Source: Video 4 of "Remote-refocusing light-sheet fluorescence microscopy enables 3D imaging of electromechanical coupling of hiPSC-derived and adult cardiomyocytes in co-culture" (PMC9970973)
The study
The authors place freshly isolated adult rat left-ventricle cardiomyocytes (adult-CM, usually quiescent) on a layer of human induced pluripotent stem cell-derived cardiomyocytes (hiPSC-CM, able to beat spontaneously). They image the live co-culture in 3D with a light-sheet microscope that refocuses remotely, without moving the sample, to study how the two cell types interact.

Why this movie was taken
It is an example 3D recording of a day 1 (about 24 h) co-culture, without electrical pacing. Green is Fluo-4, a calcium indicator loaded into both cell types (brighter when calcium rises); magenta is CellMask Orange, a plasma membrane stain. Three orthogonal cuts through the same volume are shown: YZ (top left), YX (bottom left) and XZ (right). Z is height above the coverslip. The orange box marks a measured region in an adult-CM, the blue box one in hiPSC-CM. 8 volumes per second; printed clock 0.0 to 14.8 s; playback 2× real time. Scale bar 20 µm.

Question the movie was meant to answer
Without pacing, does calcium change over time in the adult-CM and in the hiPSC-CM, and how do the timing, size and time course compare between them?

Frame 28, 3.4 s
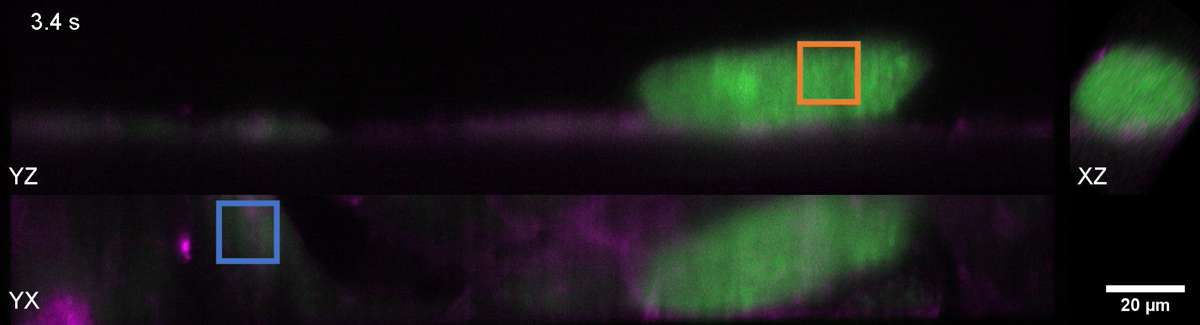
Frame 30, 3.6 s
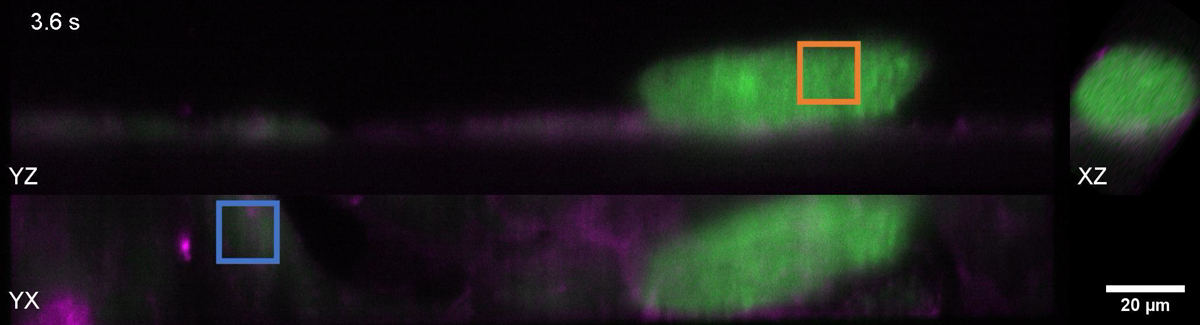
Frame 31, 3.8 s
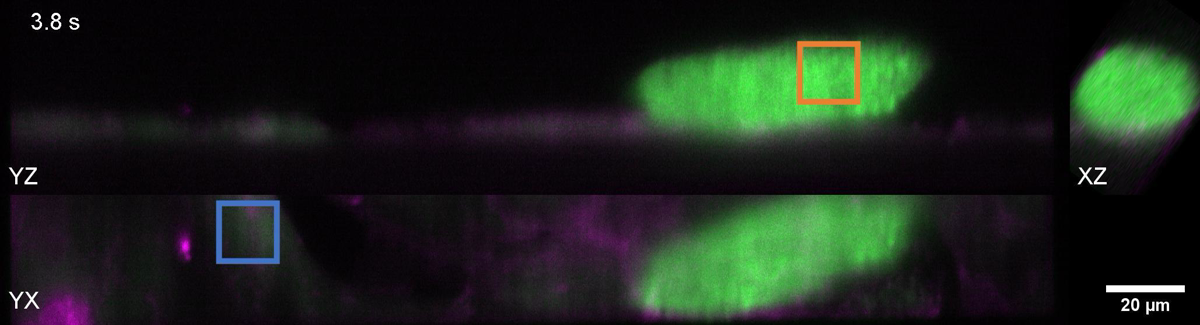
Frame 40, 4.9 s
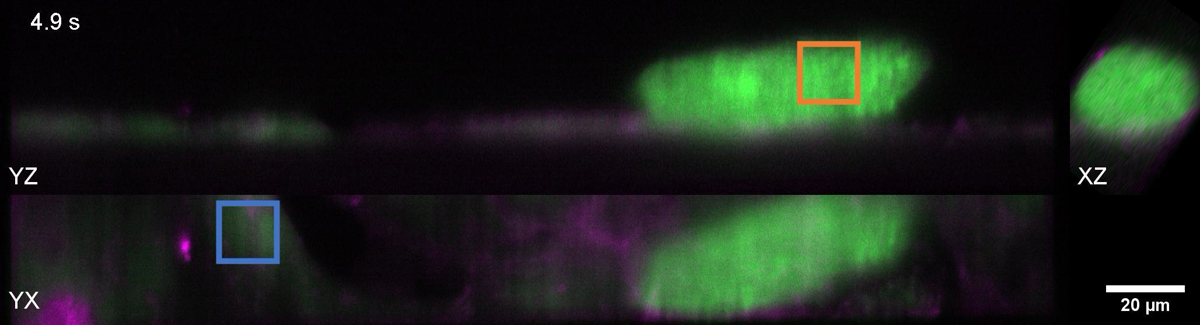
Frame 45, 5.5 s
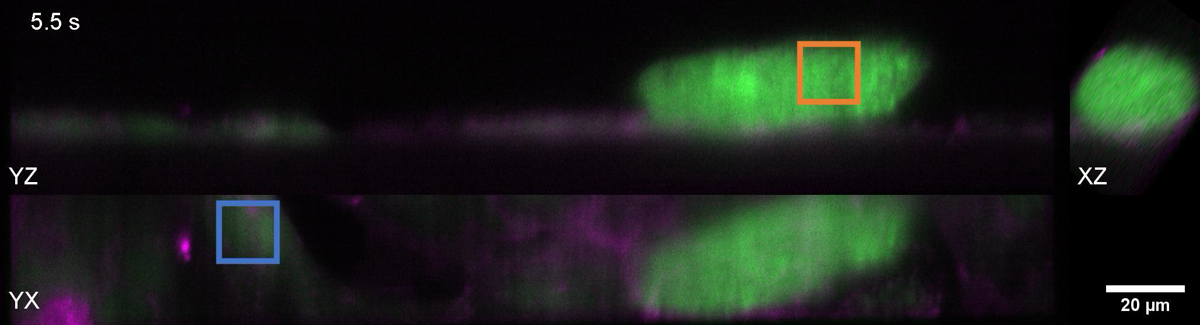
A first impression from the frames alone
One volume catches both cell types in mid-onset, so their relative timing may be recoverable to better than one volume. Seen: at 3.6 s the lower part of the adult cell and the hiPSC-CM beyond the gap have already brightened, while the upper adult cell and orange box have not. The divide lies at about the same scan position in both, and by 3.8 s the whole adult cell is bright. Inference: the divide is the moment of firing written into the plane-by-plane volume scan, so cells roughly 100 µm apart fired within a small part of 0.125 s. Alternatively, release really began at the face touching the sheet, which would point to excitation entering from below. Either reading bears on who leads, which whole-volume times cannot answer.

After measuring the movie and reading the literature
Plane-by-plane scan freezes one heartbeat's start
In one 3D snapshot of one beat, parts of an adult heart cell and of the stem-cell layer have already lit up with calcium, most likely because the microscope records the volume one tilted plane at a time; the two began nearly together, but which was first cannot be told.

Tests that would decide the matter come first: reversed scans, time-stamped raw planes and voltage imaging cannot be run on this movie, and the one further beat here does not help.

The observation is real at one of this movie's two onsets. At 3.6 s the lower part of the adult rat myocyte has begun to brighten while its upper part and the orange box have not; one volume later the whole cell is bright. Of six hiPSC-CM sheet regions, two rise by more than 3 SD in the same planes and one by 2 SD; the blue-box cell does not. A cell-free gap barely changes in the same cut, although the other cut shows some stray light.

The pattern is not an underside. In XZ the divide runs at -30 to -36 degrees, close to the 37-degree imaging planes, and a horizontal divide fits worse (R2 0.70 against 0.91). The microscope takes 38 planes in sequence, 2.56 ms each, on a one-way ramp. Timing each plane greatly improves the adult fit at this beat and modestly improves four of five sheet regions; the reverse direction is worse for the adult. In Video 6 the divide crosses all cells and moves between two beats, which an anatomical origin would not do. Scan timing is about 88% likely.

Several results count against it. The right-edge sheet does not prefer plane timing. At beat 2 the adult fit is worse with it. Fitted slopes at beat 1 are steeper than the scan. Across five independent movies only 3 of 12 onsets show a visible divide; most of the others were judged by eye.

Who leads stays open. Raw dF/F puts adult and left sheet within about 10 ms; drift-corrected fits put the sheet 9-19 ms earlier; scan-timed fits put most sheet 15-40 ms earlier and the right edge 72 ms, but the blue-box cell 12-14 ms later, and free-slope fits at beat 2 put the adult first. The mechanism of coupling is untested. For this one cell and beat the supportable statement is onset within a few tens of milliseconds, order unknown.

The paper documents the scan and plots synchrony from whole-volume traces (Fig. 5; Supplementary Figs 3-4); the text read does not mention the split volume. The nearest opened paper maps millisecond onset in single adult myocytes in 2D (PMC9971815). What is left as new is small: a known scan effect that carries some timing. The authors offer the raw data on request.

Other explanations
1. Release truly begins at the face touching the sheet (about 5%). For: the lit side includes the underside, and beat 2 of the adult does not favour scan timing. Against: the divide is tilted like the planes (R2 0.91 vs horizontal 0.70); 10 um in about 25 ms is too slow for action-potential-triggered release and too fast for a usual calcium wave (established knowledge); far sheet shares the divide side; in Video 6 the divide moves between beats.
2. Scan timing plus a small bottom-first component (about 4%). For: divide a few degrees shallow, free slope steeper than the scan. Against: exponential fits of a sigmoidal rise may give the same steepness (inference).
3. Stray light from the adult cell makes the sheet's share of the divide (about 2%). For: YZ gap rises 0.7 grey at frame 30. Against: YX gap rises only 0.2 where the far sheet rises 2.6.
4. Display or compression artefact (about 1%). Against: the change follows plane geometry and frame 29 is flat.

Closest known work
Nearest opened: PMC9971815 (passages), same group, 2D light-sheet of paced adult myocytes; maps time-to-half-maximum, with 2-3.5 ms differences between cell regions. Same: ms onset mapping in adult myocytes. Differs: one plane, no hiPSC-CM.
PMC9970973 (source, opened): same movie and scan, synchrony at volume resolution.
PMC4874460 (passages): oblique plane microscopy of myocytes at 25 volumes/s, sequential planes at 1.5 ms, wave origins in 3D. Differs: single cells, spontaneous waves.
PMC11538346 (listing only, not opened): 500 volumes/s, would solve the timing directly.
Left as new: only that one published volume of this co-culture carries a within-volume record of onset in both cell types. The sequential-scan skew itself is general knowledge; one search for a paper using it for timing gave nothing on point.

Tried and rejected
Underside-first release (divide plane-parallel; moves between beats in Video 6). Stray light as the whole sheet signal (gap control). Beat 2 as a second adult timing point: frame 75 flat, frame 76 already 70-84% risen in every plane, and plane-timing fits it worse than no timing. Plane-timed fits as a measured lead: order changes with region and model. Adult onset by Y block: 10% crossings scatter over u = -8.3 to -10.2, 4 of 9 blocks unresolved. My earlier statement that no estimate puts the adult first was wrong and is withdrawn.

